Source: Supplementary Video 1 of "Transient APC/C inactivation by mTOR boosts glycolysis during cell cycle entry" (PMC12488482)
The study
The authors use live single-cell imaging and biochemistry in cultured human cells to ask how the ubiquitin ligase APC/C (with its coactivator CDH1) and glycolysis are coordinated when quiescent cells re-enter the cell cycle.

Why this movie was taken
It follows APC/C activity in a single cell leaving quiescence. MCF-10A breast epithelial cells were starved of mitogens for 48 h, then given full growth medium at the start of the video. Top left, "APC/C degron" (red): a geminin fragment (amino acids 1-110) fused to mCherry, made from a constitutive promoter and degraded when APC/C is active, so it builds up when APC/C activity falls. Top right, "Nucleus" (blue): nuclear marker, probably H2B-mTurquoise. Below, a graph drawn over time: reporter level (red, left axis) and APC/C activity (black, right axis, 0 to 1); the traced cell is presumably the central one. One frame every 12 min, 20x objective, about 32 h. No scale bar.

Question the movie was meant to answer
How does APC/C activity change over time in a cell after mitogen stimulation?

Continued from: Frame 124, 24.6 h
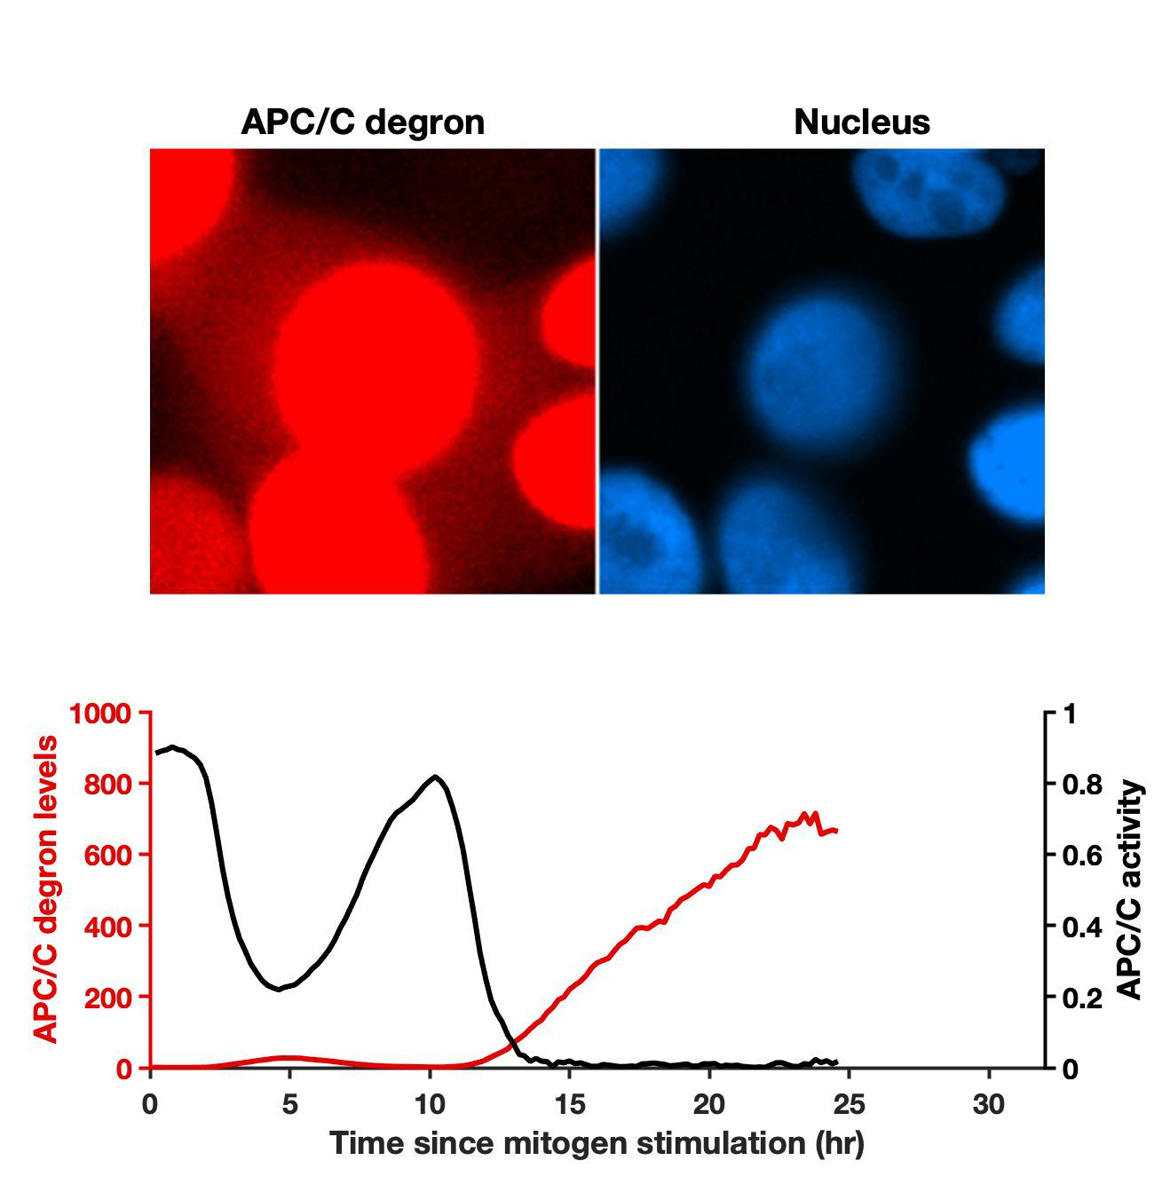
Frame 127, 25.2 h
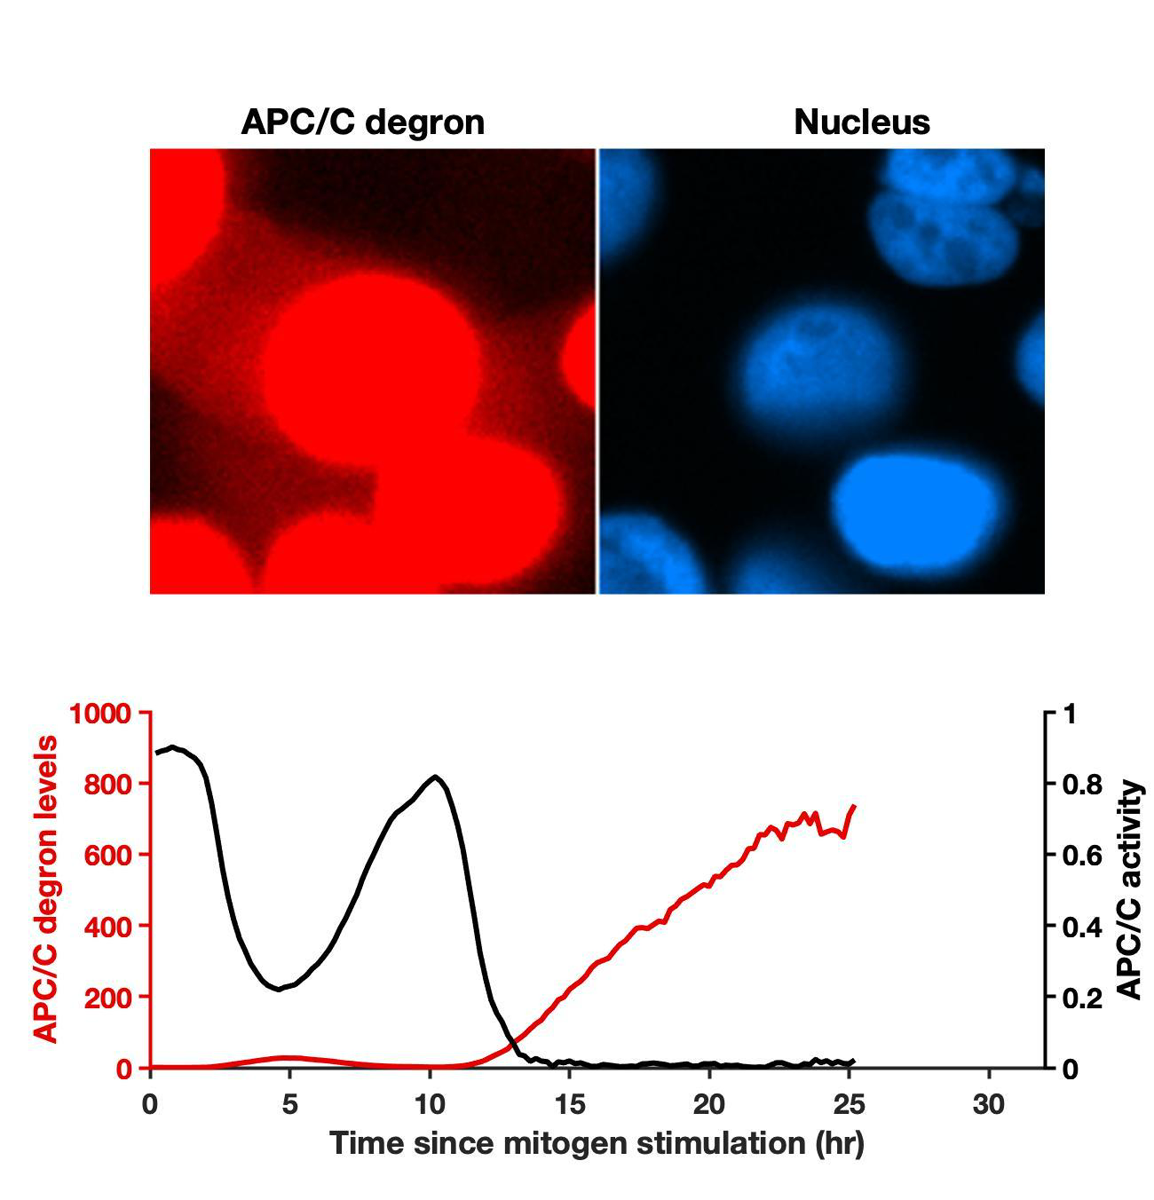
The central cell still holds APC/C off and remains in interphase. Its degron slips to about 650 units by 24.8 h, then jumps to about 735 by 25.2 h, while calculated activity stays near 0.02. That rise is roughly three times faster than its earlier synthesis-limited accumulation, so more complete signal collection, or spillover from the saturated cell arriving beside it, probably contributes. The recovery supports a measurement or cell-height explanation for the recent plateau rather than renewed destruction.

Its nucleus also regains chromatin texture and a nucleolus-like gap by 25.2 h, which argues against imminent mitosis; my earlier late-G2 rounding interpretation now looks weaker.

The lower-left neighbour moves from intermediate to display-saturated degron by 25.0 h, so its apparently partial APC/C activity was probably a passing stage of inactivation. The nuclei above keep almost no degron despite clear nucleoli, so their APC/C remains active. Neighbours also shift around the central cell, consistent with migration within the epithelial sheet.

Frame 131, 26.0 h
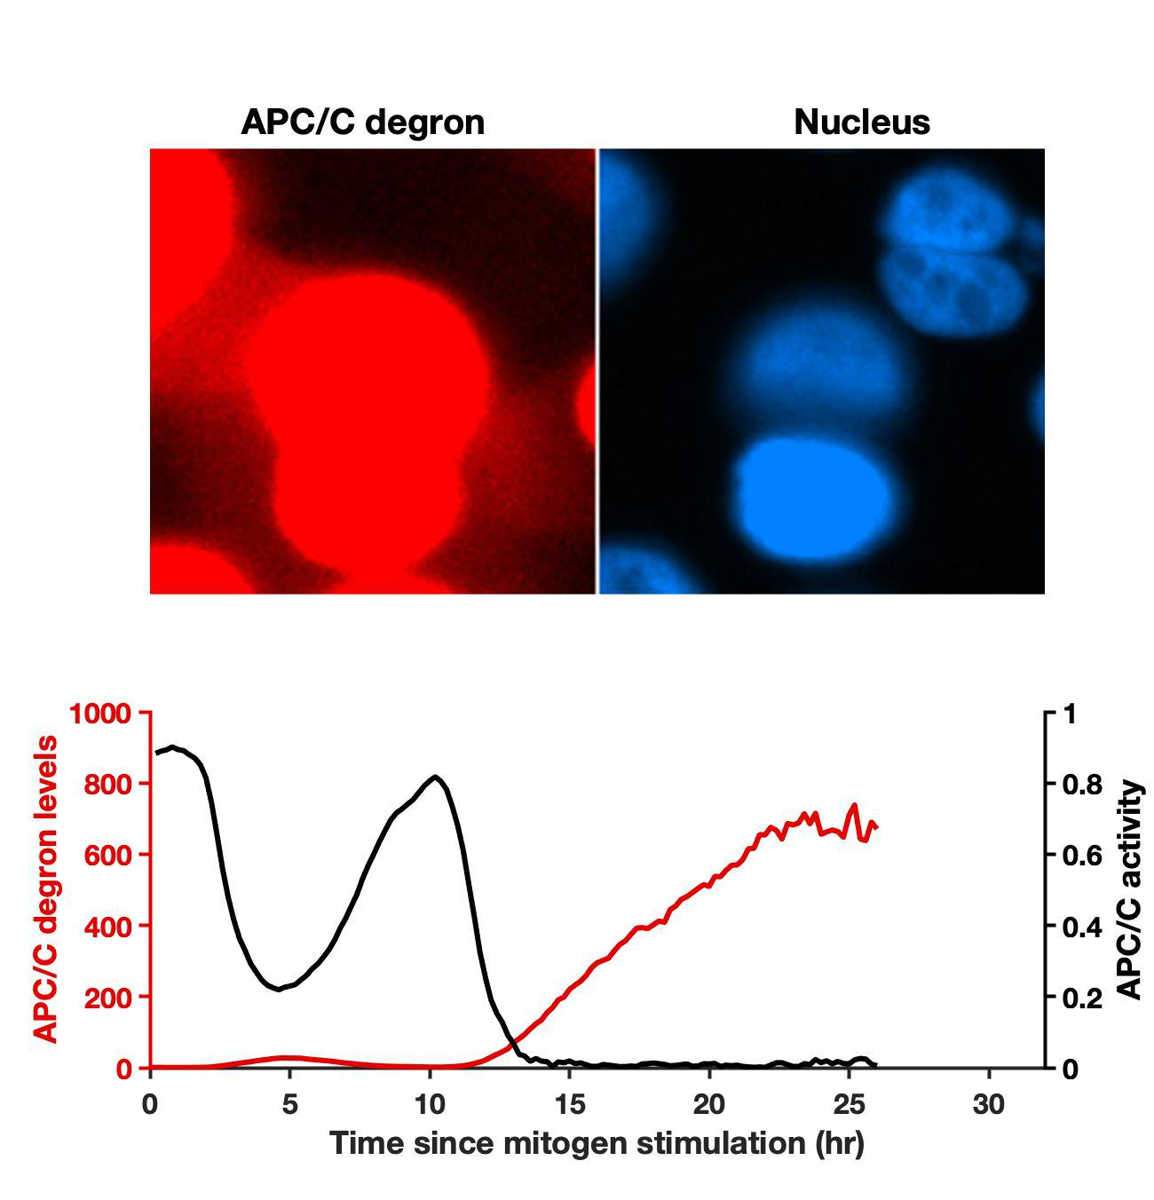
The central cell still holds APC/C off, almost 13 hours after activity reached near zero, and remains in interphase. Its degron drops from about 740 to 645 units by 25.4 h, then recovers partly to about 675-690. A pool that rebounds within minutes is not being cleared by APC/C-CDC20, and calculated activity stays at or below about 0.03.

The nucleus loses its chromatin texture and nucleolus-like gap again by 25.4 h, just as measured degron falls, supporting a change in cell height as the cause of these swings. The saturated neighbour meanwhile moves beneath the central cell until their degron signals merge, yet the reading is lower, so spillover now looks a poor explanation for the 25.2 h jump. Crowding by this migrating cell could be lifting the central one, but rounding in G2 remains possible; no chromosomes condense.

The two nuclei above stay nearly degron-free, their APC/C still active.

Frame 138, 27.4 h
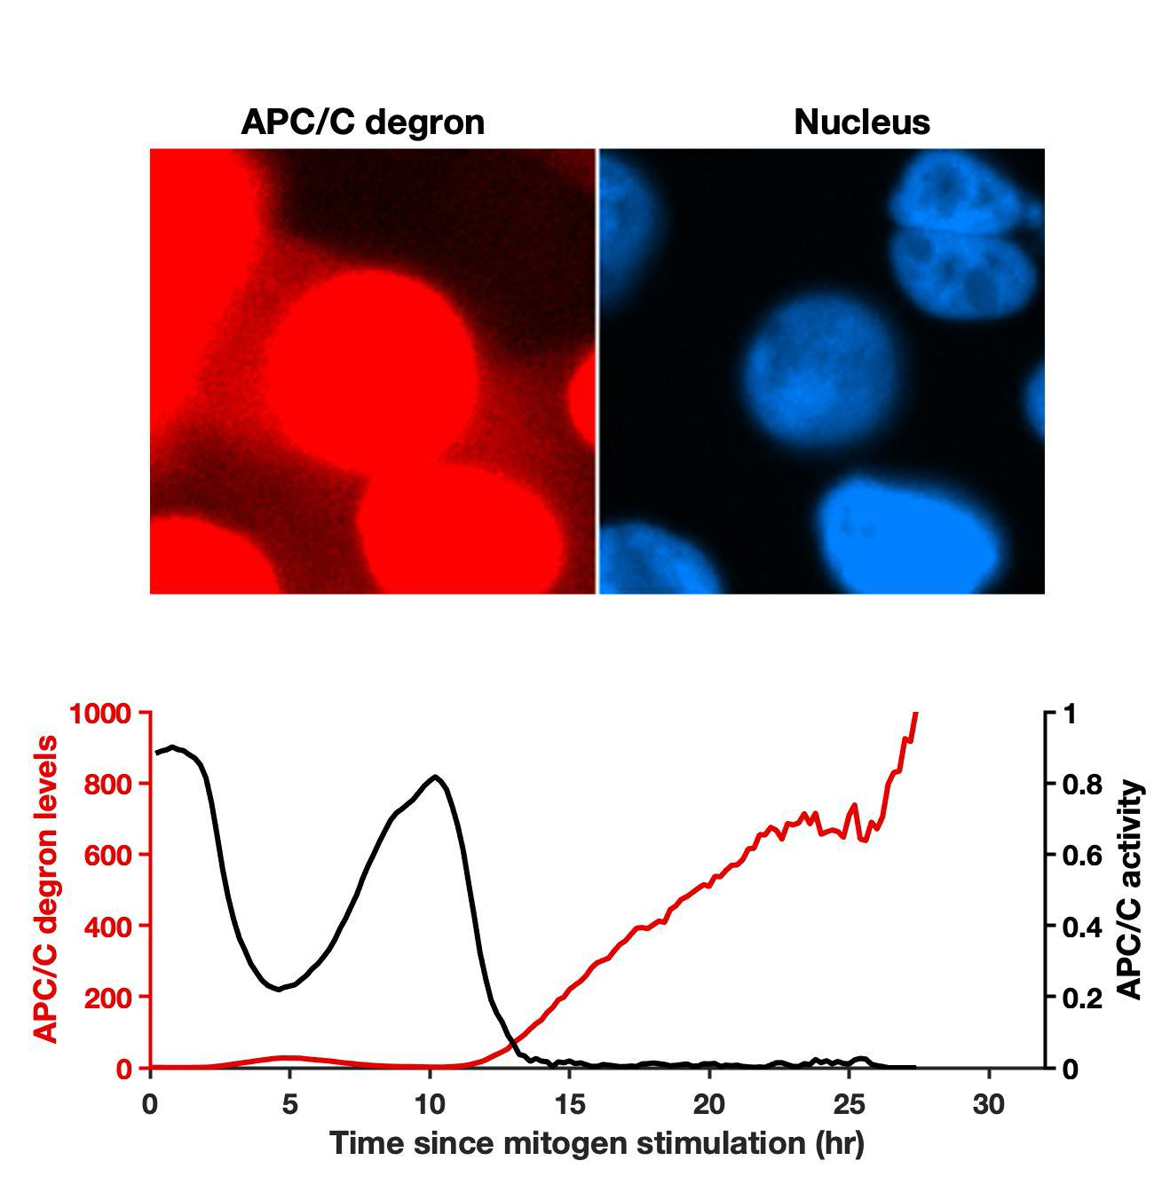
The central cell still holds APC/C off, now about 14 hours after activity reached near zero, without having visibly entered mitosis. Its degron leaves the plateau after about 26.2 h and climbs from roughly 700 to 1,000 units by 27.4 h, the top of the axis, about three times the earlier synthesis-limited rate. Yet about 1,000 units is close to where steady production of 60 units per hour since 22 h would have brought it. The cell probably kept making degron throughout, and the plateau read low while other nuclei crowded it and its height changed, so this rise is largely the reading catching up.

The saturated neighbour slides away during the rise, which argues against spillover. As it leaves, the side of the nucleus pressed against it rounds out and the edge sharpens, with patchy chromatin, so release from crowding explains the rounding as well as late G2 does. The chromatin marker brightens by only about 13%, against more than 40% for degron, so a thicker or better-focused nucleus cannot by itself explain the rise.

No separate chromosomes or degron loss appear, so mitotic APC/C-CDC20 has not visibly acted. Calculated activity flattens at zero, its lower limit, so it cannot register this faster rise.

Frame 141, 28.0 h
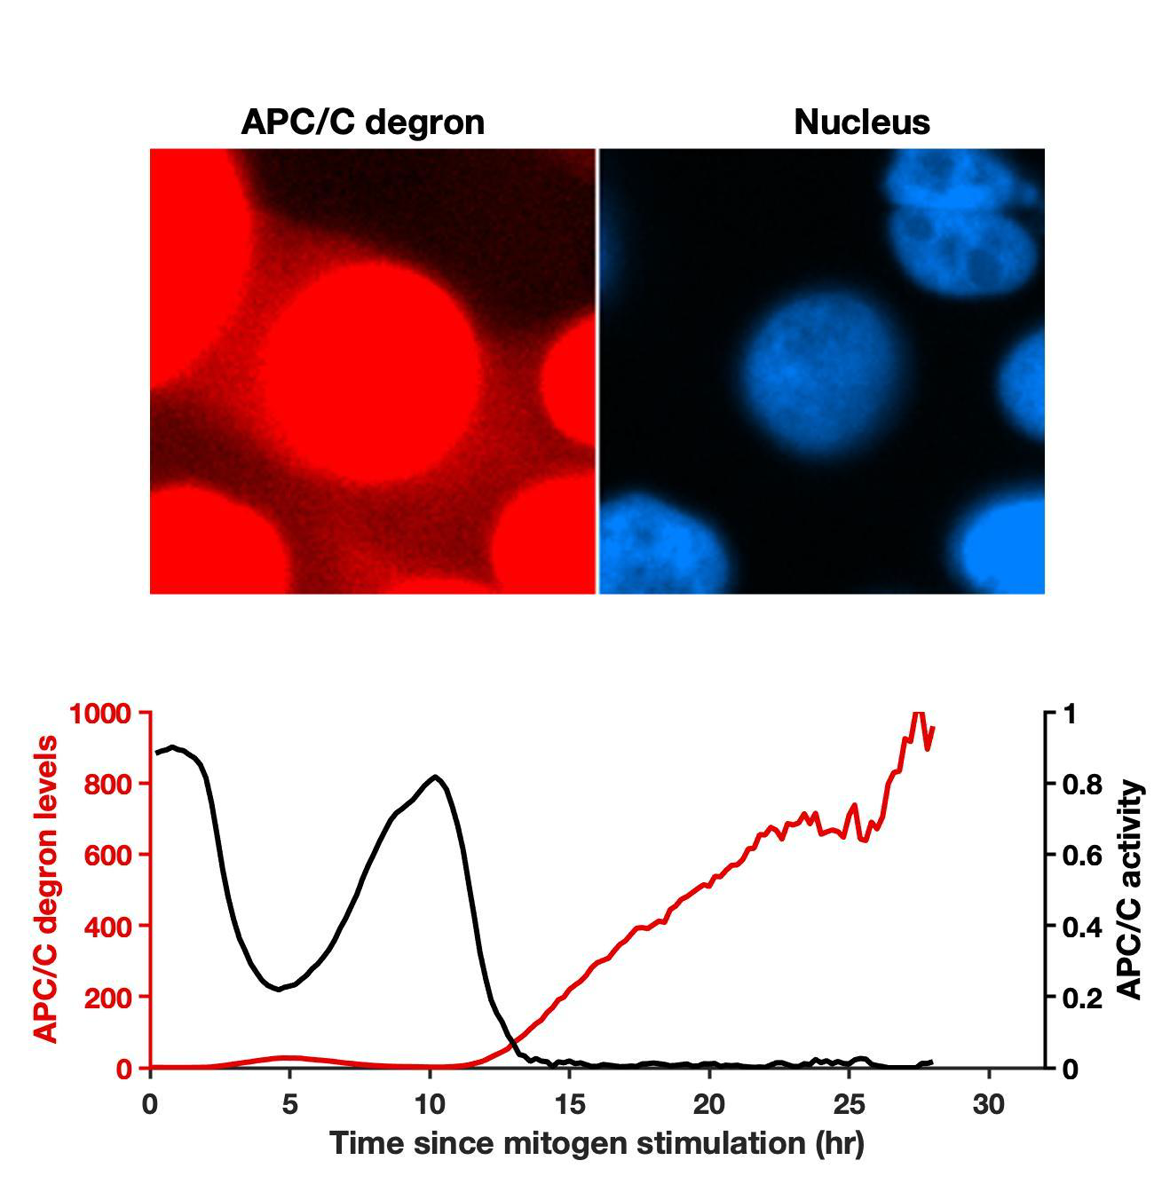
The neighbour at the upper left enters mitosis at about 27.4–27.6 h, while the central cell stays in interphase with APC/C held off. The neighbour's degron, until then packed in its nucleus, spreads through a rounded cell as its smooth chromatin disc collapses into clumps. That is what nuclear envelope breakdown does to a nuclear protein. The degron stays saturated afterwards, so APC/C has not begun to clear it, as expected while the spindle checkpoint restrains APC/C-CDC20.

The central cell does none of this, about 14.5 hours after its activity reached near zero. Its degron passes the 1,000-unit axis limit around 27.4–27.6 h, drops to about 895 at 27.8 h, then recovers to about 955. A pool that rebounds within one frame is not being cleared, and calculated activity lifts only to about 0.02. Its nucleus stays round and intact but broadens slightly and softens as the signal drops, which supports changes in nuclear height or thickness behind these swings. Late G2 remains plausible from the cell's timing, but is unproven.

The two nuclei above remain nearly degron-free, still destroying the reporter 28 hours after stimulation.

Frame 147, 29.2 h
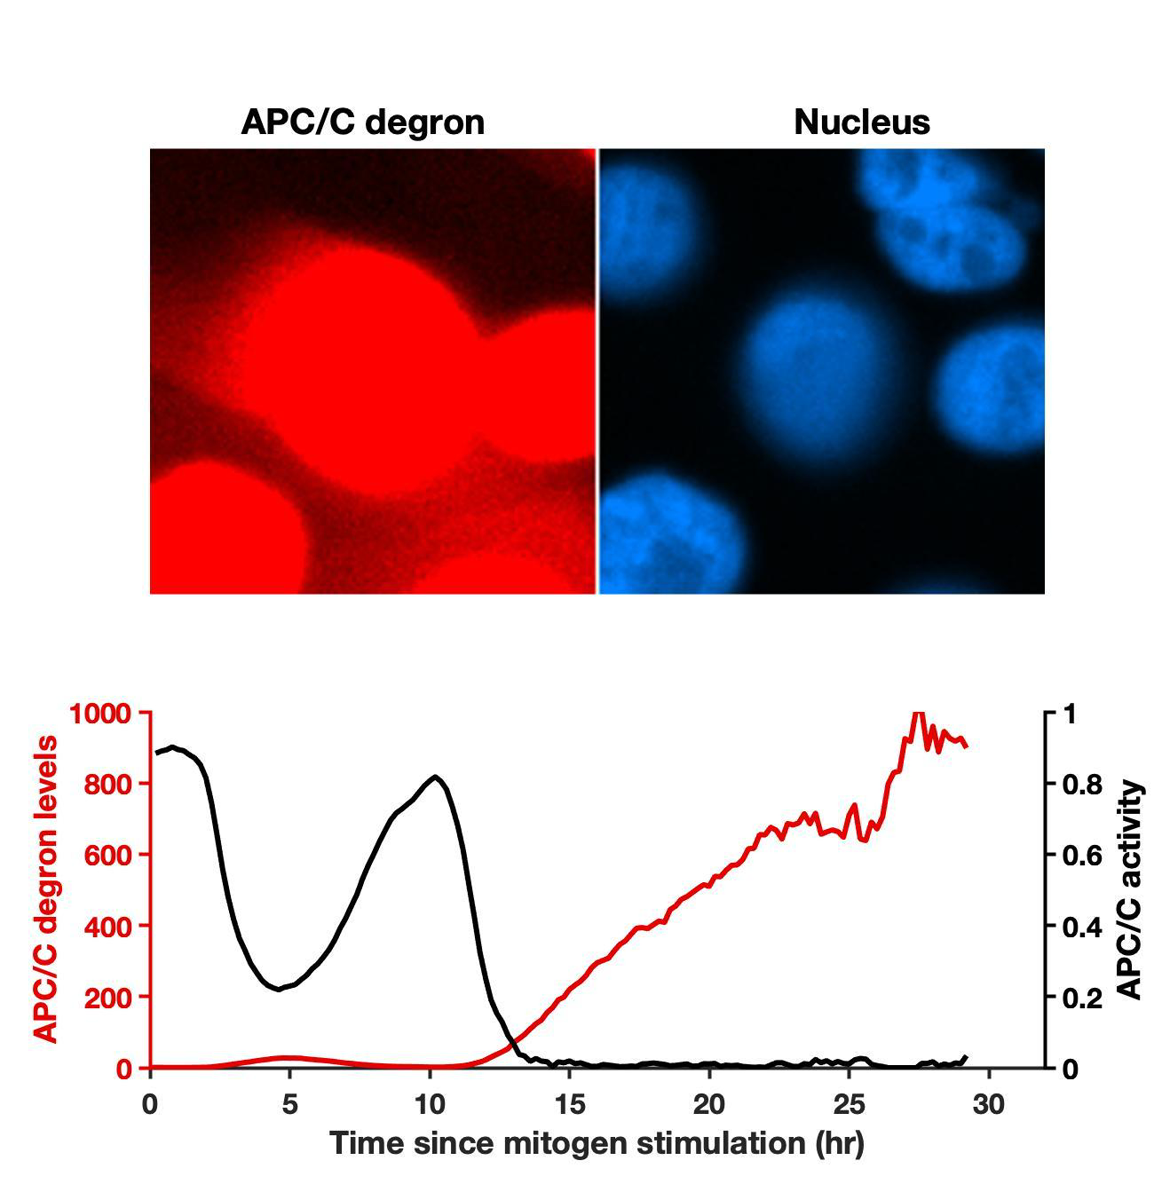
The neighbour to the upper left exits mitosis in this interval and shows how abruptly APC/C returns, while the central cell stays in interphase with APC/C held off. By 28.6 h the neighbour's chromatin is a bright, compact mass and saturated degron fills the cell, as expected once the nuclear envelope has broken down. Degron then falls to moderate at 28.8 h and is nearly gone by 29.2 h, as the chromatin decondenses into an interphase-like nucleus, presumably one daughter with its sister out of view. In other work, APC/C-CDC20 starts this destruction near anaphase and CDH1 maintains it into G1.

The central cell lacks that signature. Its degron wavers between about 890 and 945 units and ends near 900, and the uptick in calculated activity to 0.03 is within the earlier flicker. Its intact nucleus loses texture and blurs again, probably from a height change. Late G2 remains plausible. The two nuclei above remain almost degron-free, with APC/C still active.

